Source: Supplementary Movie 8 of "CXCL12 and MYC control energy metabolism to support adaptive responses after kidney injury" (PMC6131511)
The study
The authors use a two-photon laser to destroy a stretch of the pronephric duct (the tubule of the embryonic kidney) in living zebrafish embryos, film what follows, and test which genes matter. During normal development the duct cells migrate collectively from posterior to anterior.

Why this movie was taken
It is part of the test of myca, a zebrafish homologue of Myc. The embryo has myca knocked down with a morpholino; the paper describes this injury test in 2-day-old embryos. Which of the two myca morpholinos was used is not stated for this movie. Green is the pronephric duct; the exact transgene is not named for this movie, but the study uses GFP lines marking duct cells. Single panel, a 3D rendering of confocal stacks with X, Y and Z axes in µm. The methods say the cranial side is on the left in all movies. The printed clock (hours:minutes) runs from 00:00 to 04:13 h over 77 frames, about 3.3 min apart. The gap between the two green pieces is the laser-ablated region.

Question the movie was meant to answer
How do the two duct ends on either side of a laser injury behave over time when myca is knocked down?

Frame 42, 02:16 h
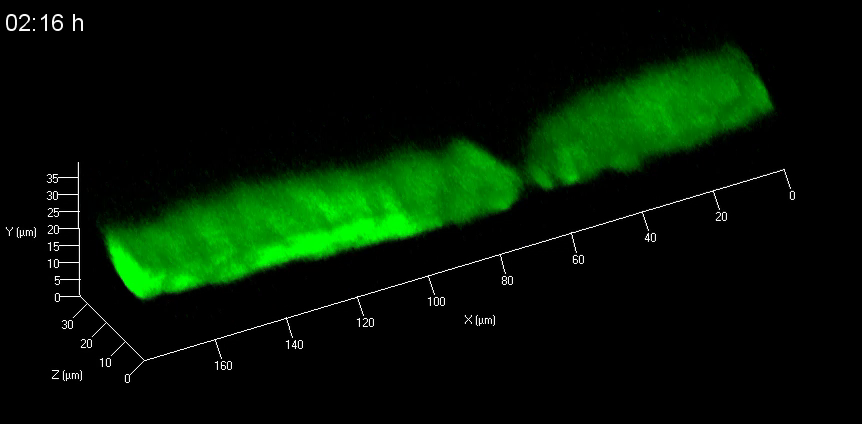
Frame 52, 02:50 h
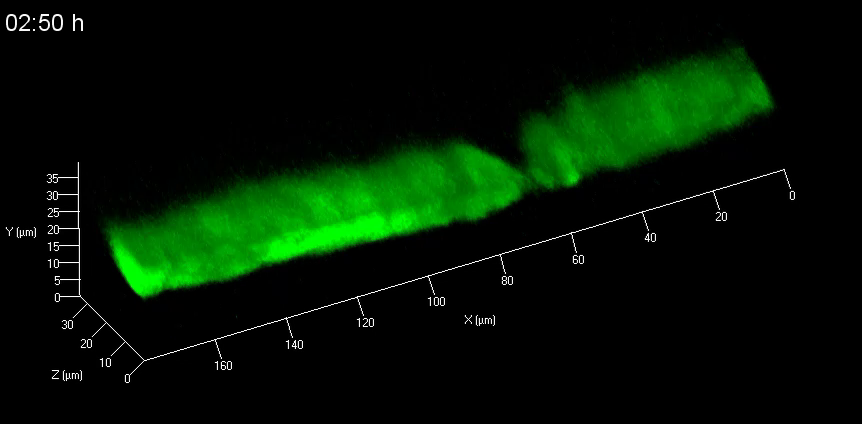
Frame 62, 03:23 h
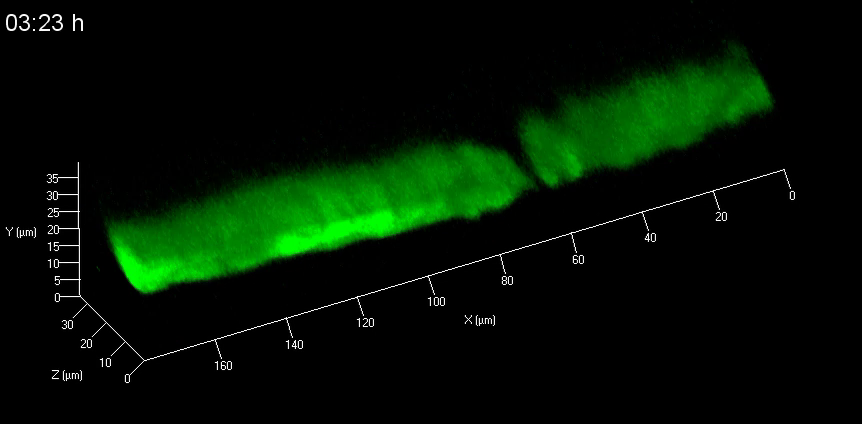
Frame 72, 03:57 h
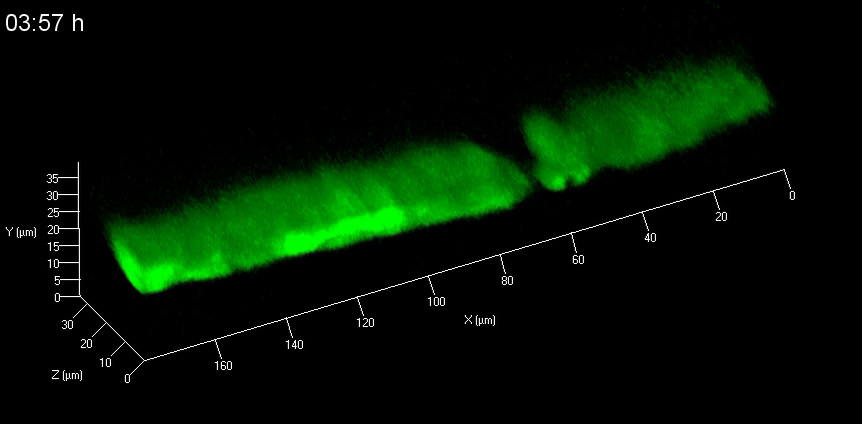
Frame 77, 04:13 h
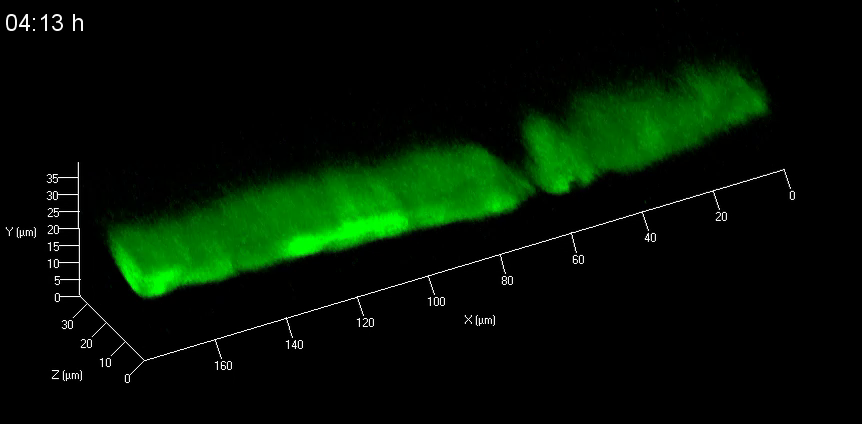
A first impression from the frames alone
In the last hour the advancing stump seems to compress behind a stationary tip, reversing its early stretch. Seen: from about 03:07 to 04:13 the sharp front end of the GFP-rich streak moves steadily toward the wound by roughly 5 µm, while the tip makes almost no net gain. The stretch between them shortens from about 40 to 35 µm. In the first hour the leading part of the same stump roughly doubled in length. Established: other work gives normal duct migration as about 2–6 µm/h, and the streak moves at about that pace. Inference: followers may keep migrating normally while the leaders are blocked at the interface, so cells pile up. The defect would then lie in joining or in passing the interface, not in follower motility. The notes report follower movement but not this switch from stretching to shortening. Main caveat: the streak's front may be set by the edge of the imaged volume and not mark fixed cells.

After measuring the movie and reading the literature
Kidney duct shortens behind its stopped tip
In one myca-knockdown zebrafish the advancing end of a cut kidney duct stops on meeting the other end while tissue just behind keeps arriving, and part of one wild-type duct does something similar, so the movie cannot show that this is caused by losing myca.

Two limits come first. No control-morpholino movie and no nuclear tracks are available, so a myca cause cannot be tested. The wild-type comparison I could run came out mixed.

The first reader proposed that in the last hour the advancing stump compresses behind a stationary tip, which would place the defect at the interface. In this one duct the shortening is seen. The bright streak used to measure it is a poor ruler: it probably marks where the stack edge cuts the duct, and its front jumps back about 23 px just before the reported window. Tracking surface texture elsewhere gives the same direction. Between frames 57 and 77 all 8 start points at u=192-258 advance 3.3-3.8 µm, all 6 near the front advance 1-2 µm, and the tip does not advance. These points overlap and are not independent. The gradient begins near contact at about 01:20 and is larger before frame 57, when followers advance 7-9 µm. Spacing between two marks falls 23% from frame 26 to the end.

Some measurements go against a simple pile-up. Further back the duct still stretches, and height behind the tip rises only before frame 57 and is flat in the reported hour.

Wild-type Movie 1 partly matches. The authors' leader and follower draw together after contact, and on the upper side the front mark stalls while tissue behind continues. On the lower side the front keeps advancing at least as fast as its followers, and masked tracking shows much of that stump still stretching. An earlier, cleaner-looking result was contaminated by a static arrow and is withdrawn. In wild-type Movie 2 the leaders turn back after closure, which looks like relaxation. Movie 9, the other knockdown, never makes contact.

Supplementary Fig. 9 labels the advancing end distal, so this stump is following its normal direction. The paper reports contact without patency, but nothing I read or viewed plots shortening after contact; Supplementary Figs 8 and 10 score repair only. Earlier work on this tubule showed fast, then slowing, collective migration and modelled crowding limits.

I favour contact arrest with followers still arriving, not necessarily specific to myca, at about 60%. A longer stall caused by myca loss remains possible. What is left as new is a strain measurement in one morphant duct.

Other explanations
1. Streak front is a volume edge and compression an artefact. First half probably right (streak jumps back); second half contradicted by marks off the streak. 5%.

2. myca-specific failure at the interface with follower motility kept (first reader). For: followers move while the tip stays stopped for almost 3 h; in the one wild-type duct the lower front keeps advancing after contact; the authors report contact without patency. Against: the upper side of that duct does show shortening; no matched control; 1 morphant. 20%; not excluded.

3. Elastic relaxation of the stretched front. For: tip falls 429 to 411 px in frames 26-42; in Movie 2 the two left leaders turn back after closure, from 217 and 249 px (frame 71) to 248 and 260 px (frame 112). Against: in Movie 8 followers advance while the tip stays put. 10% as the main cause, larger as a contribution.

4. Whole-embryo drift. Both stumps shift the same way in the first hour, but drift cannot make a gradient along one stump. Under 5%.

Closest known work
PMC4092191 (opened, passages; nearest): same tubule, laser gap, collective migration averaging 7.4 µm/h that slows with time; model neighbours repel when too close, giving a rapid fall in migration. Left as new: local strain behind a stopped tip, in 1 morphant duct.

PMC6131511 (opened, source): contact without patency, stretch before closure.

PMC3399848 (opened, passages): developmental migration model with repulsion under compression; no wound.

PMC9455417 (opened, passages): control morphants bridge 80 µm in about 2 h, patency by 4.5 h; no compression passage found.

PMC9322613, PMC6110746: search only, not opened.

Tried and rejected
My first wild-type texture result (-10 and -17 px near the interface against -22 to -28 px behind, about 3 µm of shortening) is withdrawn: the static arrow overlay lay in the tracked band. It also gave slower motion near the wound before contact (-27 against -64 px), contrary to the authors' spheres. Masked tracking restores faster motion near the wound before contact (about -63 to -98 px at u=730-930 against -61 to -71 px at 1010-1090, errors up to 11.5 px) but gives the mixed result after contact. Rows 118-142 failed to track (correlations down to 0.15) and were discarded. Streak front as ruler: rejected, jumps back. Low tip threshold: rejected, the bridge merges the stumps. Late thickening: not found.

